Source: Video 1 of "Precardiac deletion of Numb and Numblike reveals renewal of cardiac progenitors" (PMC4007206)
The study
The authors use mouse embryos, embryonic stem cells and explant culture to study cardiac progenitor cells, the second pharyngeal arch (PA2, a transient bulge beside the embryonic heart), and the cell-fate regulators Numb and Numblike.

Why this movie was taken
To follow PA2 cells directly outside the embryo. PA2s were dissected at embryonic day 9.0, after a 2 h EdU label (not visible here), and cultured in 3D Matrigel in serum-free medium. No Numb or Numblike deletion is mentioned for this explant. Red is RFP from a Cre reporter (Ai9) that permanently marks cells that expressed Mesp1, an early mesoderm gene, and all their descendants; it does not report cell type or differentiation state. Grey appears to be transmitted light. Single panel, fluorescence time-lapse over days of culture; frame interval and scale are not given, and no clock is printed. A black box seen late in the movie marks the area enlarged in Video 2.

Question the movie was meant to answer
What do the RFP-marked cells of an isolated PA2 do over time in 3D culture?

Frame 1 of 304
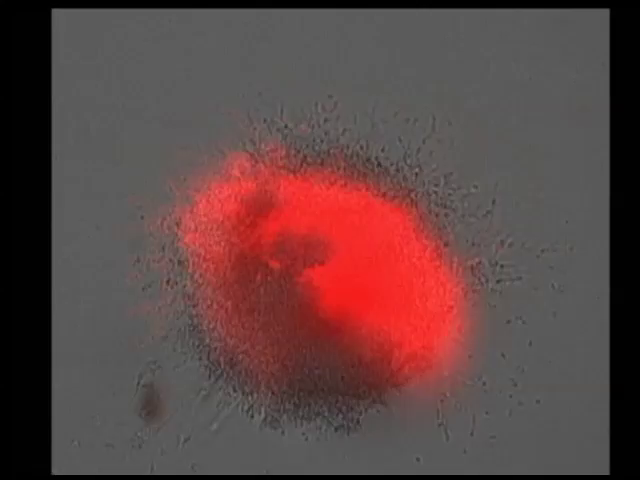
The explant is a mouse second pharyngeal arch, normally a short-lived bulge beside the embryonic heart. At this stage an arch is known to have ectoderm outside, endoderm inside, and between them a mesodermal core surrounded by neural crest mesenchyme. In the embryo, arch mesoderm feeds cells into the growing outflow end of the heart and also gives rise to head muscle and vessel cells. Isolating the arch in serum-free Matrigel removes the heart and neighbouring tissues, so the culture tests what its cells can do without them: stay, divide, migrate or differentiate.

RFP marks Mesp1 descendants, so it reports mesodermal ancestry, not present fate. These cells already occupy one side of the explant as a dense mass, while the other side is only weakly labelled, which fits a mesodermal core lying beside other tissue. The thick tissue blurs the signal, so its brightness cannot be read as cell number.

The explant is alive and has evidently been settling in for some time, because many single, often elongated cells have already crawled radially into the matrix. Most of these lack obvious RFP and are probably neural crest mesenchyme, though no marker confirms that. The few RFP-positive cells already outside lie mainly along the flank that faces the densest mass across the weakly labelled gap; the emigrants next to the mass itself look unlabelled. Most of the Mesp1 lineage is still inside the explant.

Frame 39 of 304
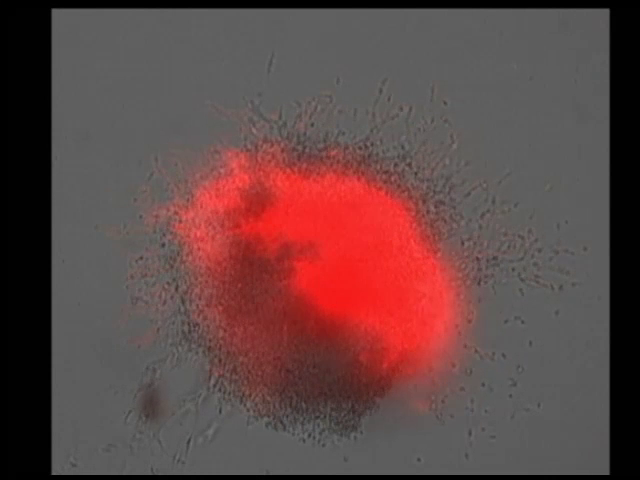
The arch's cells are spreading into the matrix while most of the Mesp1 lineage stays in the explant. Around much of the margin, elongated cells reach farther out as radial strands, and one spindle-shaped cell now lies well ahead of its neighbours. This gradual advance looks like mesenchymal migration: cells probably grip matrix proteins through integrins, pull forward with actomyosin and move away from the crowded explant. Division may add cells behind the front, but cannot be resolved here.

Fine RFP-positive cells are now clearer among these emigrants, especially beside the weakly labelled flank and along the nearby margin. More emigrants may therefore be mesodermal than my first note suggested, though many still lack clear RFP.

Inside, the weakly labelled gap loses about a quarter of its area as RFP closes in from its edges. A thin RFP-positive arc lengthens along one edge of the gap into a hook by about frame 9, and by frame 20 it has merged into labelled tissue that bridges toward the mass and partly cuts off an upper pocket. A sheet or cord of mesodermal cells, perhaps the wall of a small vessel, was probably bending around the pocket, although tissue folding or compaction could do the same. The explant's main outline barely changes, so its mesoderm is rearranging more than visibly expanding.

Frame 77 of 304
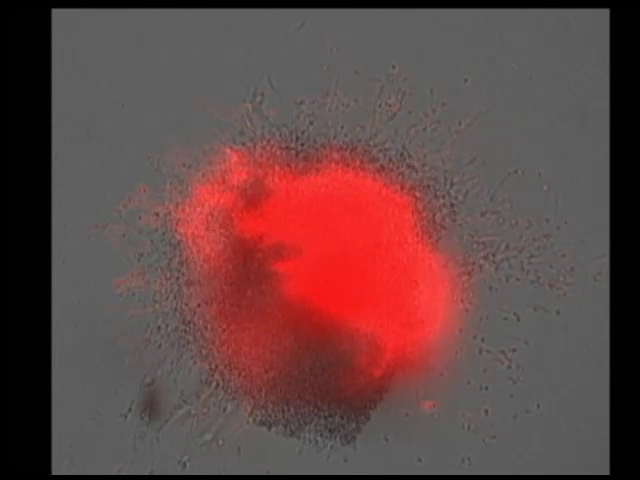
A migrating cell divides ahead of the arch's front, so proliferation adds cells to the outgrowth. The leading spindle-shaped cell rounds up at frame 64, pinches in two at frame 65 and has split by frame 66; one daughter then moves farther out, while the other turns back toward the explant. Rounding followed by two elongating, separating daughters is what mitosis of a mesenchymal cell looks like. Neither daughter shows clear RFP, so this does not show that mesoderm itself divides.

The Mesp1 lineage now contributes visibly to the outgrowth on most sides. Many emigrants that looked unlabelled earlier show RFP, so my first guess that most were neural crest looks too strong. The reporter is permanent, so better focus or RFP build-up could reveal cells already there.

Inside, the densely labelled mesoderm keeps edging into the weakly labelled gap. Its opposite border becomes slightly indented where weakly labelled cells crowd against it, but the border beside this notch bulges outward and the labelled area grows by about a tenth. Growth or spreading is therefore likely alongside any shifting of the tissue. The weakly labelled lobe also tightens into a sharper-edged tip.

Just outside the mass, a diffuse RFP-positive patch condenses into a small, bright cluster and stays there. Its cells may be gathering or rounding up, and dying cells are possible too.

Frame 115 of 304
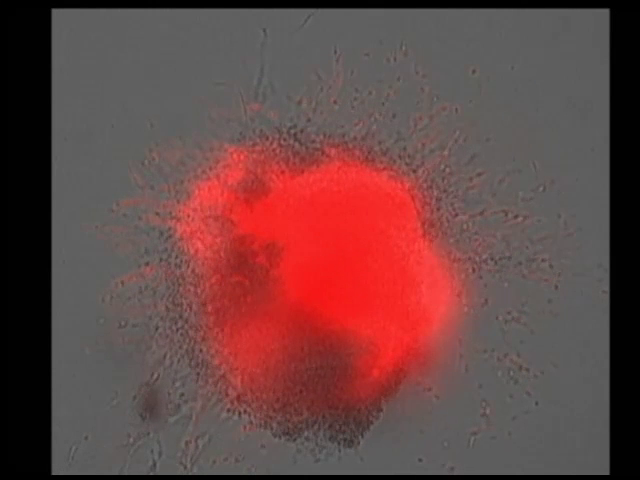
The arch is now sending out longer, more polarised cells, and the Mesp1 lineage takes part in this on most sides. RFP-positive emigrants become common on the flank facing away from the gap, where few were visible before. Emigrants that were short or branching have become slender and radially aligned, and one pair of very long, thin processes reaches far ahead of the rest. The daughter cell that turned back probably forms one limb of this pair, as a process from the outgrowth extends beside it. Such shapes suggest mesenchymal cells pulling on matrix fibres, though early endothelial sprouting is also possible; RFP cannot separate these fates, and the longest processes show little of it.

Inside, RFP-positive cells appear as separate spots and short arcs within the weakly labelled gap, while its lower part brightens. Individual cells therefore probably infiltrate it, alongside bulk tissue shift, unless they have simply come into focus or accumulated more RFP.

The weakly labelled lobe keeps a straight edge and an angular tip, while small loose cells gather beyond its lower margin. The bright cluster outside the mass loses most of its RFP early in this interval and breaks into small round bodies that linger for a while. Its cells may be dying or dispersing, though a focus change could contribute.

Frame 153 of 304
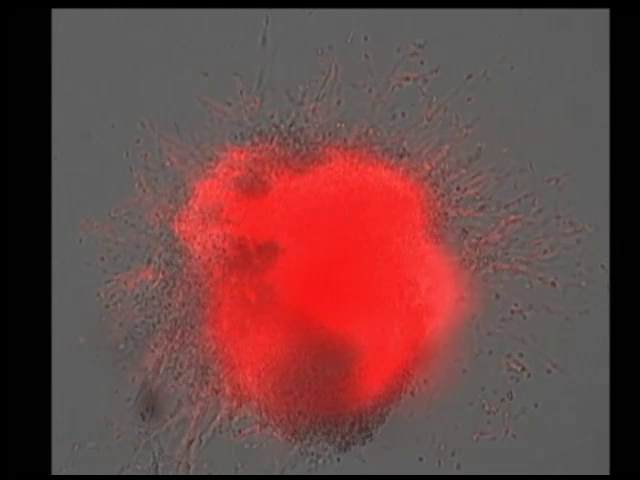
The Mesp1 lineage is filling in the weakly labelled side of the arch, so labelled mesoderm increasingly occupies or overlies tissue that first looked nearly free of it. RFP spreads up the lower part of the gap, leaving a small remnant near its top, while the labelled flank beside the weakly labelled lobe broadens. Fine labelled spots and a short streak lie along the closing edge, supporting local infiltration. The gradual brightening across the neighbouring tissue could also reflect division, RFP build-up or tissue folding, and this view cannot show depth.

Outside, labelled cells lengthen into aligned radial strands that extend farther on the flank facing away from the gap, consistent with continued mesenchymal migration, perhaps with cells following one another along shared matrix tracks. The longest processes shift slightly outward, which suits crawling cells better than sprouts anchored to the arch. No obvious tube forms, and a time-lapse that spreads 304 frames over days is too slow to follow beating, so the fate of these cells remains open.

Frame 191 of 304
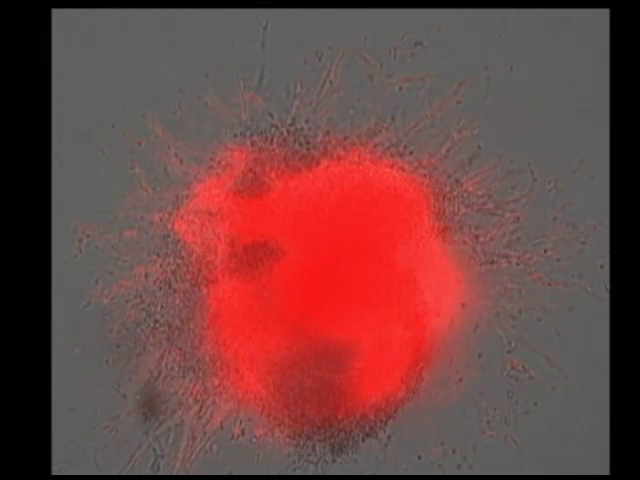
The Mesp1 lineage keeps filling in the weakly labelled side of the arch, but unevenly. The band between the remnant of the gap and the dim area near the arch's free margin loses its mottling and becomes almost uniformly RFP-positive, and this dim area recedes at its upper edge. The gradual change fits continued infiltration with some division, although RFP build-up in cells already there would look similar. The remnant itself hardly shrinks and becomes better outlined, so closure has stalled there. It may be a cohesive unlabelled pocket, perhaps epithelium or neural crest, that mesodermal cells go around or cannot enter.

Outside, the emigrant zone thickens more than its front advances. Labelled cells crowd the flank beside the gap, while aligned strands on the opposite flank become more interwoven, suggesting that cells now branch, turn and contact one another. The leading long process forks at its tip, as a migrating cell does when probing the matrix; endothelial behaviour remains possible.

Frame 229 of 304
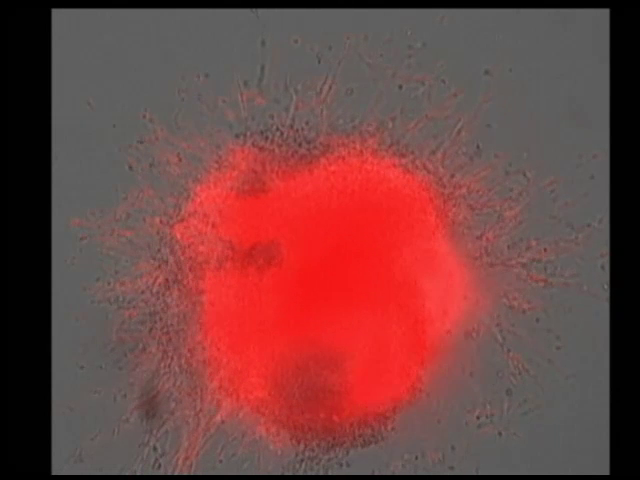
The Mesp1 lineage resumes filling the weakly labelled side of the arch, mostly by gradual encroachment. The remnant I described as stalled narrows to a small patch with a faint, mottled tail, so it is probably not the impenetrable pocket I proposed. The dim area near the free margin also becomes rounder as its upper edge keeps receding and RFP strengthens along its outer rim, where small bright spots appear late. Labelled cells probably move in or over from several sides, perhaps dividing too, but RFP build-up or tissue thickening could contribute. The labelled area of the whole arch also grows by about a tenth, and its edge moves outward on both flanks and at the free margin, so the tissue is spreading or growing as well as rearranging.

Outside, migration continues with little net advance. Labelled emigrants form clearer radial strands on the flank facing away from the gap. The outer part of the longest process comes and goes, faint at frame 210, sharp and forked at 220 and faint again at 229, so it is more likely drifting through focus or probing than lost. Small round bodies are scattered among the outer cells; they could be dividing or dying cells, or debris.

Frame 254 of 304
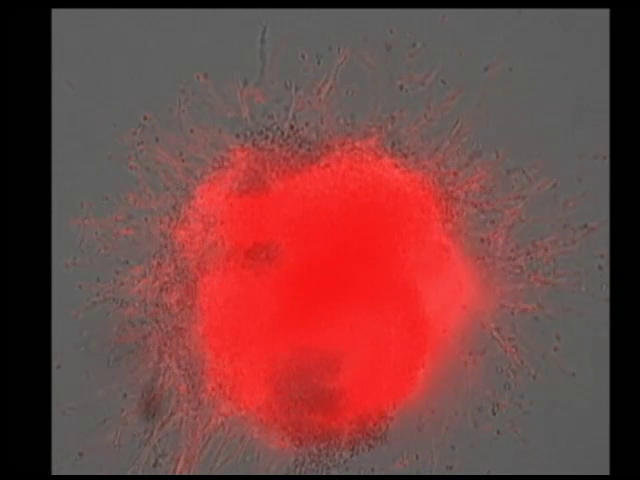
The Mesp1 lineage has now almost enclosed the old gap: the tail beside the remnant nearly fills with RFP, leaving a faint trace and a small mottled island. Neighbouring labelled cells are probably still creeping in or over it, though RFP build-up could contribute. The dim area near the free margin shrinks by at least a quarter. On its side next to the dense mesoderm, a blunt RFP-positive notch starts to push in from about frame 242, so filling here becomes directional, either because labelled cells advance together or because the tissue folds.

Outside, RFP-positive cells form a fuller fringe on the flank beside the gap, and aligned strands fan out from its lower end. The outer limit scarcely advances while the arch's own labelled edge keeps creeping outward, so cells are mainly populating and reorganising matrix already reached, by migration and possibly division. The longest process is visible again as a continuous strand with little RFP. Its tip is clearly forked for much of the interval and only slightly so at the end, as in a cell that keeps probing the matrix.

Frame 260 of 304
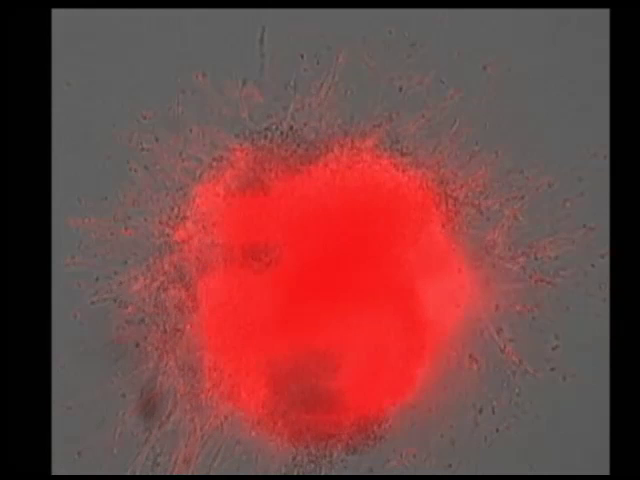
The arch does not visibly change over this short interval, and the Mesp1 lineage makes no clear advance. The mottled island, the faint trace of its tail and the dim area near the free margin all keep nearly the same size, and the blunt labelled notch in that dim area is still there. This fits a slow process, since creeping, folding and division would all need more frames than this to show.

Most of what seems to change is loss of image sharpness in frames 255 to 259, which softens the tissue texture and then largely recovers; it is not cells merging. The RFP-bright patch at the arch's edge on the flank next to the gap looks rounder afterwards, but it was already there and is hardly brighter, so no bunching, rounding or death of its cells is shown.

Emigrants largely hold their positions and radial alignment. The longest process looks thinner and unforked at the end, which the same loss of sharpness could explain.

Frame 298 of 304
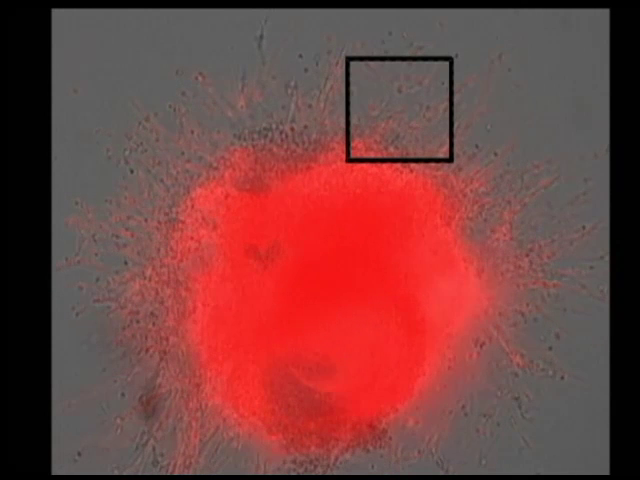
The Mesp1 lineage advances again into the last weakly labelled areas. The mottled island loses its tail and shrinks to a small notched patch. In the dim area near the free margin, the blunt RFP-positive notch lengthens into a sharp, curved tongue, clear by about frame 265 and brighter by frame 290, and the dim area is reduced to a crescent with a small island beyond the tongue. So thin and sharp a line suits a fold or a sheet of labelled cells seen edge-on, and labelled cells moving in as a group remain possible; RFP build-up alone would less easily make it.

The labelled arch also broadens by about 7%, on both flanks and at the weakly labelled lobe. The bright patch on the flank beside the gap becomes hard to tell from a fuller labelled fringe. Emigrants remain radial, with little net advance.

The boxed area, marked from about frame 269, contains labelled margin and emigrants that change only slightly here. Beating cannot be judged at this frame interval. The authors' faster movie of this same area shows RFP-positive cells at the margin contracting rhythmically, and its caption calls them cardiac myocytes, so some of the Mesp1 descendants seen here have probably become heart muscle.

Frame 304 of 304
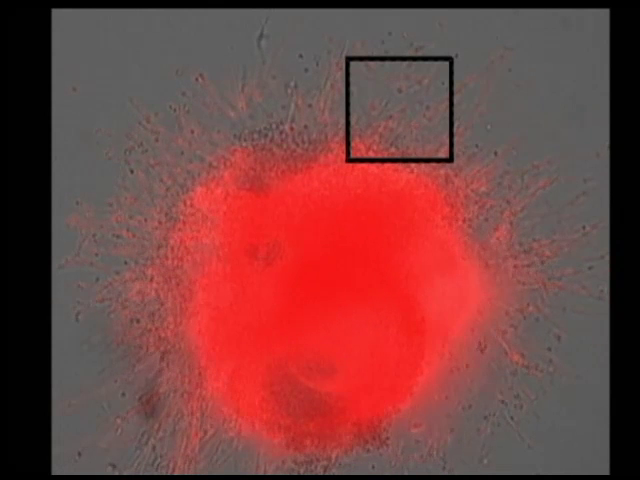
The Mesp1 lineage is still closing over the last weakly labelled pocket as the movie ends. In the mottled island the notch widens from a V to a U within the first few frames and then holds, while the whole patch grows fainter. Labelled cells are probably moving into or over it, though tissue shifting in depth could look similar. The RFP-positive tongue persists as a thin, sharp line in the dim area near the free margin, so it is a stable structure; a fold and a sheet of invading cells remain equally plausible.

Emigrants keep their radial arrangement without a clear advance. The leading, weakly labelled cell has a thick body with a thin process at each end, consistent with a migrating cell still probing the matrix.

Over the culture, then, the isolated arch keeps most of its mesoderm in the explant, where it spreads and fills the weakly labelled side, while labelled cells also enter the matrix. RFP and this frame interval cannot show differentiation or contraction. From other evidence, a commentary on the study reports that some cells migrating out of such explants spontaneously become cardiomyocytes [PMC4007203], and the authors' faster movie of the boxed margin shows RFP-positive cells beating.

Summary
The isolated second pharyngeal arch survives without the heart, keeping most of its Mesp1 lineage inside while sending cells into the matrix. At frame 1, RFP-positive mesoderm forms a dense mass beside a weakly labelled region, and most cells already outside show little RFP. The leading emigrant, which has little RFP, divides at frames 64–66, and its daughters move apart. By frame 77, labelled cells appear in the outgrowth on most sides, and by frame 115 many are long and radially aligned, as expected of mesenchymal cells pulling on matrix. After that the front advances more slowly, by about 13–15% in radius on the flanks, and hardly at all after frame 229, while labelled strands thicken and interweave (frames 153–191) and form fuller fringes (frames 229–304).

Inside, RFP closes over the weakly labelled region, fastest between frames 115 and 153; the last remnant holds its outline to about frame 191 and then shrinks. A labelled notch enters the dim area near the free margin from about frame 242 and becomes a sharp curved tongue by frame 265. By frame 304 a small faint island and a dim crescent remain. The labelled area nearly doubles over the movie, partly by this filling and partly because the arch's edge moves outward, mainly after frame 115. Labelled cells probably move in or over the weakly labelled tissue and divide, but folding, thickening or RFP build-up could contribute. Frame intervals are not given, so rates cannot be stated.

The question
The movie answers the question partly. The Mesp1-derived cells of an isolated arch persist for days, spread within the explant, and populate the surrounding matrix as elongated, mostly radial cells. Frames 1, 115 and 191 show the emergence and alignment; frames 191, 254 and 304 show continued filling inside and a denser fringe outside. One division is seen, in a cell without clear RFP; division of labelled cells is likely but is not resolved in thick, blurred tissue. RFP marks ancestry, so this movie alone cannot show whether cells stay progenitors or become cardiac muscle, endothelium or another type, and its frame interval is too long to follow beating. The authors' faster movie of the boxed margin fills part of that gap: RFP-positive cells there contract rhythmically, and its caption calls them cardiac myocytes. A commentary likewise reports that some cells leaving such explants spontaneously become cardiomyocytes [PMC4007203]. How many emigrants do so, and when, is not shown here.

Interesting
1. Clearly labelled emigrants become common only after many weakly labelled cells are already outside (frames 1–115), first on the flank beside the gap and later on the opposite flank. Neural crest may leave first, with mesoderm following. Confidence is low, since focus or RFP build-up could explain it. Test by tracking Mesp1 and neural crest lineages in two colours, with Sox10 or AP-2α staining.

2. The outgrowth fills in more than it advances after about frame 115: the area of labelled emigrants rises about 2.6-fold while the front moves about 13–15%. Migration may be limited by contact between cells, by matrix, or by missing signals from the heart, and emigrants that become muscle may stop crawling. I am moderately sure of the pattern but not of its cause, and some cells leave the recorded field. Test with single-cell tracking, late EdU pulses, softer matrix, heart co-culture and a cardiac troponin reporter.

3. The weakly labelled region closes unevenly, leaving islands and gaining a curved labelled tongue (frames 191–304). Labelled mesoderm may be invading around resistant unlabelled tissue, or the explant may be folding, which the thin, sharp line of the tongue would suit. Confidence in invasion is low. Test with light-sheet imaging, photoconversion of edge cells, E-cadherin staining and myosin inhibition.

